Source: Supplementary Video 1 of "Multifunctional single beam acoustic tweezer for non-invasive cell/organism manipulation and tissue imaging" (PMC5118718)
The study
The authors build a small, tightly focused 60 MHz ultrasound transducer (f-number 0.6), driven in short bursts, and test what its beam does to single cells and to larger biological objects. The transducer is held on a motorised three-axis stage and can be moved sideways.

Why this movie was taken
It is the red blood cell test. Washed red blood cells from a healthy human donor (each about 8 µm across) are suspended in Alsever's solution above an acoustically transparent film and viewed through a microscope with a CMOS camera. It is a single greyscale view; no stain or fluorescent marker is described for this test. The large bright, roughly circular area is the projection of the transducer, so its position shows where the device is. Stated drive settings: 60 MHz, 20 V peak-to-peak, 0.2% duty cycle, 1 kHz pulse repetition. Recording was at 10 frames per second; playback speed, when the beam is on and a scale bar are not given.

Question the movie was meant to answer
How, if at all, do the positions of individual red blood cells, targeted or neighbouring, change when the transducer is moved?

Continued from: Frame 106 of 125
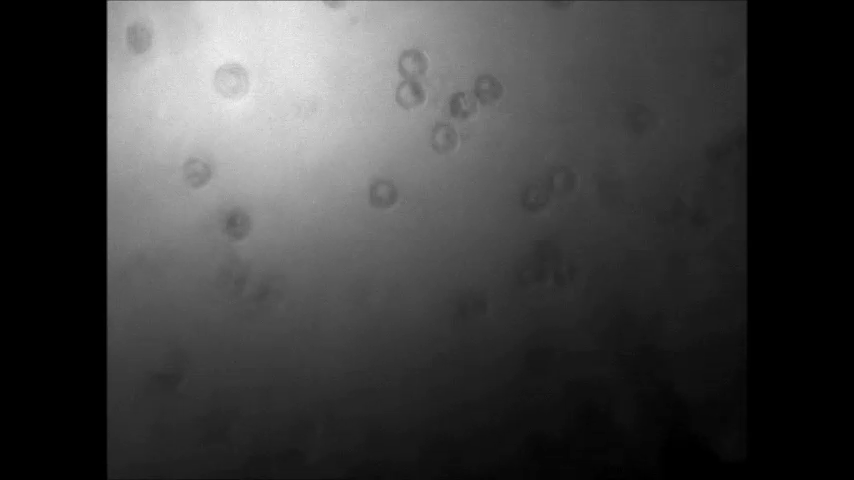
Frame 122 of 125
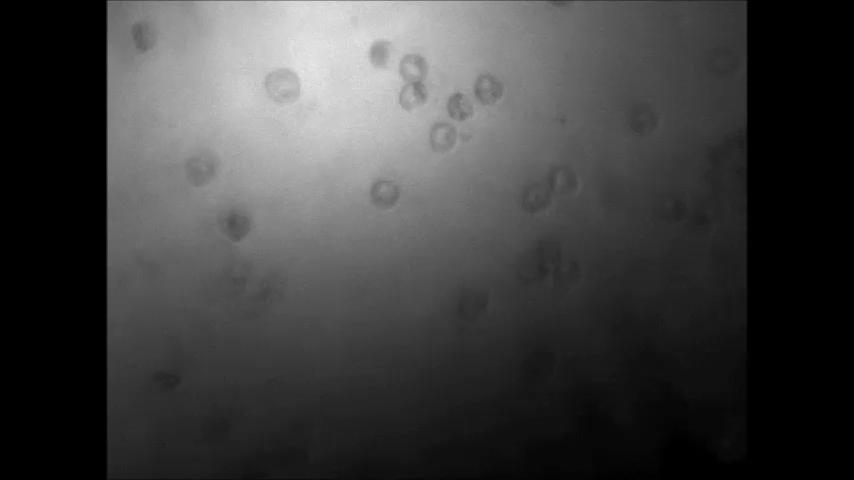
A second red cell is now moving with the transducer, so my claim that the force spares all neighbours needs narrowing. This dark, probably tilted cell enters the field and approaches the trapped disc from over four diameters away. It advances about 5 µm toward the disc between frames 107 and 111 while the transducer and disc are nearly still, so it is being drawn in rather than merely carried along. From frame 114 it keeps a little over three diameters (some 26 µm) from the disc: both advance, rest together between frames 117 and 119, then move on. The trapped disc travels about 14 µm in all as the projection shifts the same way, most of it after frame 111.

General flow is unlikely, since the nearby pair shifts by no more than about 1 µm, even with the newcomer ending beside it. A weaker side lobe of the focused beam, about one wavelength out, may hold the newcomer; local streaming on a loosely settled or raised cell could also do this. The irregular cell broadens while the transducer rests, then narrows again after frame 119, probably by tilting. The trapped disc's pale centre fades without clear deformation.

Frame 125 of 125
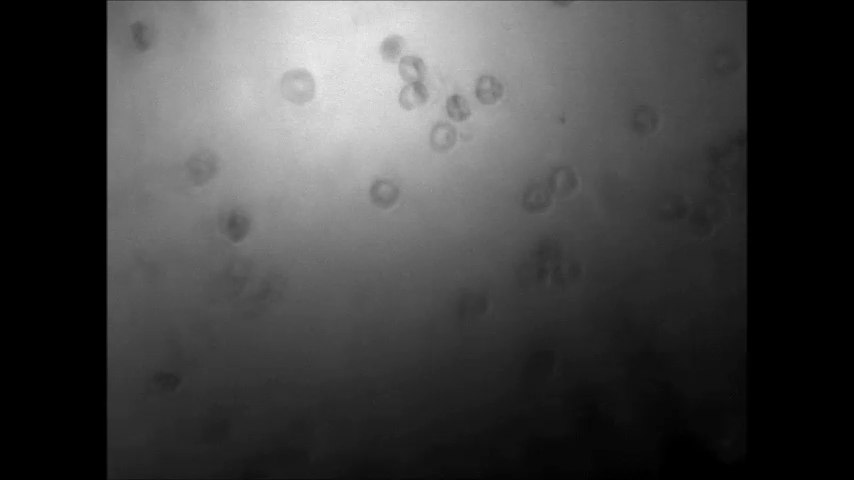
The trapped red cell ends the movie still being carried with the transducer, travelling about 4 µm and slowing from roughly 2 µm per frame to under 1 µm as the beam finishes its shift, as expected when drag stops a cell that has caught up with its trap. The dark newcomer advances about 3 µm and slows with it, keeping nearly the same separation, so a weaker side lobe or local streaming remains plausible.

The newcomer's path bends away from the pair just as it comes edge to edge with the nearer cell, probably deflected by contact or near-contact. That cell changes its shading but moves under 1 µm, perhaps tipping slightly, though lighting also changed. The companion and remaining cluster stay in place.

Overall, one disc followed the device through repeated corners and reversals, with no clear lasting deformation, while most neighbours stayed put. The newcomer shows this selectivity is strong, but not absolute.

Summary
Red cells cannot propel themselves, so a cell held in a focused sound beam moves only as radiation force pulls it against viscous drag. At first all the cells rested (frames 1-5, about 0.4 s at the stated 10 frames per second). From frame 6, one biconcave disc moved in the direction of the transducer's jump, lagging at first, and by frame 16 it had travelled about 22 µm and parked. It then followed the transducer around corners (frames 17-49), reversed with it (frames 50-52, 63-68 and 102-106) and stopped when it paused. Its fastest step was roughly 85 µm/s (frame 7), and later steps reached about 50 µm/s. That implies a lateral force of a few piconewtons, an estimate from drag. It ended about 30 µm from its start, round and without clear lasting deformation, while its companion finished within about 1.5 µm of its own, much of that an apparent shift shared by other cells as the light moved. Only late did a second cell, entering from frame 103, move in toward the disc and then travel along with it.

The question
The movie answers this clearly for the targeted cell: it moves with the transducer. The best evidence is its repeated turns and reversals (frames 17-28, 50-52, 63-68 and 102-106), which a steady current could not produce. For neighbours the answer is partial. The companion stayed almost fixed even at about two cell diameters, and the pairs and trio kept their places. Some of that stillness could be attachment to the film, because the companion at times lay nearer the middle of the bright projection than the trapped disc did (frames 47-50); otherwise the focus must be offset from the bright centre. The irregular cell and one member of a touching pair changed tilt, shifting by up to about 2 µm, and a newcomer was drawn in and carried along (frames 106-125). Without a marked beam-on time or a beam-off control, the movie cannot separate trapping from very local streaming, though trapping is likelier.

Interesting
1. The newcomer approaches while the transducer is still (frames 107-111), then keeps about 26 µm from the trapped disc (frames 114-125). For this focus, a first side lobe is expected near 25 µm, so it may sit in a weak secondary trap. Confidence is low to moderate. Map the beam with a hydrophone, and track tracer beads to measure streaming.

2. The trapped disc looks about 15-20% broader, and fainter, than its companion, even in frame 1, and its width stays nearly constant as it is moved. It may sit at a different height, or sound may already flatten it slightly; a naturally larger cell is also possible. Height is likelier, but confidence is low. Take focal stacks with the beam on and off, and vary the voltage.

3. The irregular cell repeatedly broadens and narrows near one place, and goes on changing for several frames after the transducer has stopped (frames 8-15, 17-21, 47-50, 52-56 and 106-111), as one cell of the touching pair sometimes does, while the companion does not. It also tends to look the same when the projection returns to the same place. Changing light alone or random rocking explains this poorly; a tilt set by beam position, through acoustic torque or weak flow, fits better. Confidence in tilting is fairly high, but low for its cause. Record it under fixed illumination with the beam on and off, on adhesive and non-adhesive films.

